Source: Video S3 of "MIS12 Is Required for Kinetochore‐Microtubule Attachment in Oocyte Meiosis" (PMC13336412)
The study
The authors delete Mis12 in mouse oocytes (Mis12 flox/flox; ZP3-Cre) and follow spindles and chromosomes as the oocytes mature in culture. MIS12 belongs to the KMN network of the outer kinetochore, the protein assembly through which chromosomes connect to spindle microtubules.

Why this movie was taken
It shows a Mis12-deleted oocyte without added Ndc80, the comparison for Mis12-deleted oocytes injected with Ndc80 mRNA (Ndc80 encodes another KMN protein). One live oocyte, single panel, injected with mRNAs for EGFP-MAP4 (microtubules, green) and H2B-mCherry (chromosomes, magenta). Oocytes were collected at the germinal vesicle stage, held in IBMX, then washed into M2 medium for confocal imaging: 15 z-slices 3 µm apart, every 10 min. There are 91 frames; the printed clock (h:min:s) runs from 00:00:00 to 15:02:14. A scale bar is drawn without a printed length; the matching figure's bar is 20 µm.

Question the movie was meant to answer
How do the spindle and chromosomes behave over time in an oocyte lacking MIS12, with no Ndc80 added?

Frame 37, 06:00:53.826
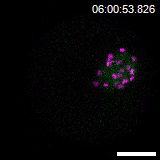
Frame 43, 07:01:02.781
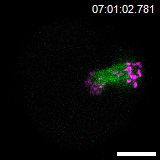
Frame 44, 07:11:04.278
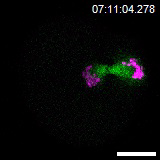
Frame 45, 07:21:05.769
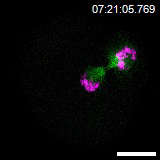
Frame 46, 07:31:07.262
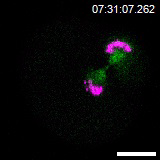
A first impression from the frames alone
Scattered chromosomes are sorted into two tidy groups only at anaphase I, as the array first gains a clear axis. Frames: at 6:20 separate bivalents lie all over an oval microtubule mass with no plate or clear poles. At 6:51 many bodies are spread along a longer, narrower array. By 7:01 almost all are in two groups, and by 7:11 they form two compact crescents. Established: anaphase sorting normally relies on bioriented homologs on a bipolar spindle. Inference: anaphase itself may build the bipolar axis here. Falling CDK1 could activate antiparallel bundling and midzone sliding, which would then carry loosely attached chromosomes outward. Homologs may disjoin in place first, so which group each one joins could be close to random. The order (disjoin, polarise, sort) would differ from the usual sequence and would explain clean-looking separation without a plate.

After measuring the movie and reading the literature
Spindle already has an axis before chromosomes part
In a mouse egg cell lacking the kinetochore protein MIS12, chromosomes scattered all over the spindle are swept into two groups within about 20 minutes; the spindle was already oval for about 100 minutes beforehand, although it turned by about 40 degrees as the chromosomes separated, so whether that earlier axis was the one used remains open in this cell.

Two limits come first. In this oocyte the earlier spindle axis did not predict the separation axis: it lay near 53 degrees at 6:41, and ten minutes later the chromosomes spread along 8, then 19 degrees. Homolog separation could not be timed here either, because the rise in visible bodies hardly exceeds its earlier scatter.

The scattered-to-sorted sequence itself is real. At 6:20 chromosomes lie all over an oval microtubule mass; at 6:51 they spread along a longer one; at 7:01 they form two groups and at 7:11 two crescents. Signal in the middle third of the array falls from 0.44-0.61 to 0.03. The control's tight plate holds 0.98-1.00 there for hours before splitting.

The claim that the array first gains an axis at anaphase does not hold. The mass was round near 4:00-4:30, but from 5:00 to 6:41 it was oval, aspect ratio 1.27-1.46 at every setting tried, against at most 1.07 for a simulated noisy round blob. Its direction stayed near 47 degrees. Anaphase strengthens this elongation while the array turns, tilts or is rebuilt; a flat projection cannot say which.

Other movies support the usual order. In S2, S7 and the Ndc80-injected S4, elongation precedes the rise in body number, and the earlier axis matches the separation axis within 20 degrees. Thus an oval array precedes sorting in 4 of 4 Mis12-deleted oocytes, the same axis is used in 3 of 4, and this movie is the exception. S7 was oval for only about 40 minutes. Plateless sorting appears in 3 of 3 uninjected-with-Ndc80 oocytes; S10 is S2 re-encoded.

The likely account, inferred and not tested, is ordinary: the spindle polarises without MIS12, bivalents fail to congress, anaphase comes early, and elongation plus poleward movement gathers chromosomes at two ends. The authors' fixed cells, with 86.88% of bivalents attached from one pole, fit this. Random allotment of homologs cannot be judged.

The paper already reports bipolar spindles, random chromosomes and surprising segregation with a polar body, and says nothing found about how sorting occurs. The nearest outside paper shows Ndc80-deleted oocytes, 0 of 58 with a stable bipolar spindle, entering aberrant anaphase; that is the better place to test anaphase-made polarity. What is left as new is timing in four cells and one unexplained turn. Figure images were unavailable.

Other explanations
(1) Anaphase itself builds the bipolar axis (first reader). For: in S3 the axis is weak, and length, brightness and direction change together at frame 42, ending 34-45 deg off the old axis. Against: earlier stable oval in S3; S2, S7 and S4 polarise first and keep roughly that axis. As sole cause in S3 ~12%; as the general rule for Mis12 loss under 5% (0 of 4). Inhibitor and midzone-marker tests could not be run. 
(2) Brief plate missed between frames: no band in S3 frames 34-42, S2 or S7, whereas the control plate lasts hours (middle third 0.98-1.00). ~3%. S4 has a partial band (0.71-0.85). 
(3) Tilt: a spindle inclined to the focal plane looks rounder, then swings into it at frame 42. Not testable without z. ~30% as contributor. 
(4) The early elongation in S2/S7/S4 is itself slow early anaphase. For: MPS1-inhibited oocytes elongate prematurely, and S7's phase is short. Against: S2 ~110 min and S4 ~2 h without more bodies. ~15%. 
(5) Near-random homolog allocation: cannot tell. Group brightness split drifts 0.82 to 0.57 over frames 43-49 with focus.

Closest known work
PMC13336412 (opened, source): same event, plateless segregation on an already bipolar spindle with polar body; it does not time axis against sorting. Left as new: only that timing, in 4 cells, and the turn in 1 cell. 
PMC7253481 (opened, nearest outside paper): Ndc80-deleted mouse oocytes, 0 of 58 with a stable bipolar MI spindle, then aberrant anaphase I with securin loss, aneuploidy including nondisjunction. Same: anaphase without alignment. Differs: there the metaphase axis fails, a better test of the first reader's idea. Its Ndc80/Nuf2 C-terminal rescue also gives bipolar spindles with extensive misalignment and no attachment, much like the Mis12 state. Its criterion is 3D aspect ratio >1.2, smooth surface, >=1 h; S3 meets ratio and duration in 2D, surface measure not reproduced (2D solidity 0.92-0.95). 
PMC12214816 (opened): MPS1 inhibition causes premature anaphase elongation masking delayed bipolarisation; drug, not Mis12. 
PMC2664963 (opened): DNA beads move poleward without kinetochores in anaphase II mouse eggs, all to one pole. 
PMC12457643 (opened): KIF11 dose needed for pre-anaphase elongation. 
Abstract only: PMC4481507 (C. elegans oocytes, lateral bundles), PMC8098747 (EG5 and KIF4A, human anaphase elongation), PMC6168559 (CDK1 loss triggers post-anaphase spindle movement in mouse oocytes, a possible source of the turn).

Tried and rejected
Spot counting: S3 rise (15 to 19-20) not clearly above its own earlier 15-19, so no onset time for S3; S2, S7 and S4 do show rises to 24-26. At most 26 of 40 separated homologs resolved, so no pair tracking. Magenta split between groups: focus-dependent (0.82 to 0.57). S10 as independent repeat: rejected, mean pixel difference to S2 1.8 against 7.7 for an unrelated movie, with matching clocks. Repeated frames in S3: none, smallest consecutive difference 1.8. Chromosome ellipse before anaphase in S3: no consistent angle, so microtubule ellipse used; this also means the chromosomes give no independent support for the early axis in S3. Testing that S3 separated along its earlier axis: came out against.

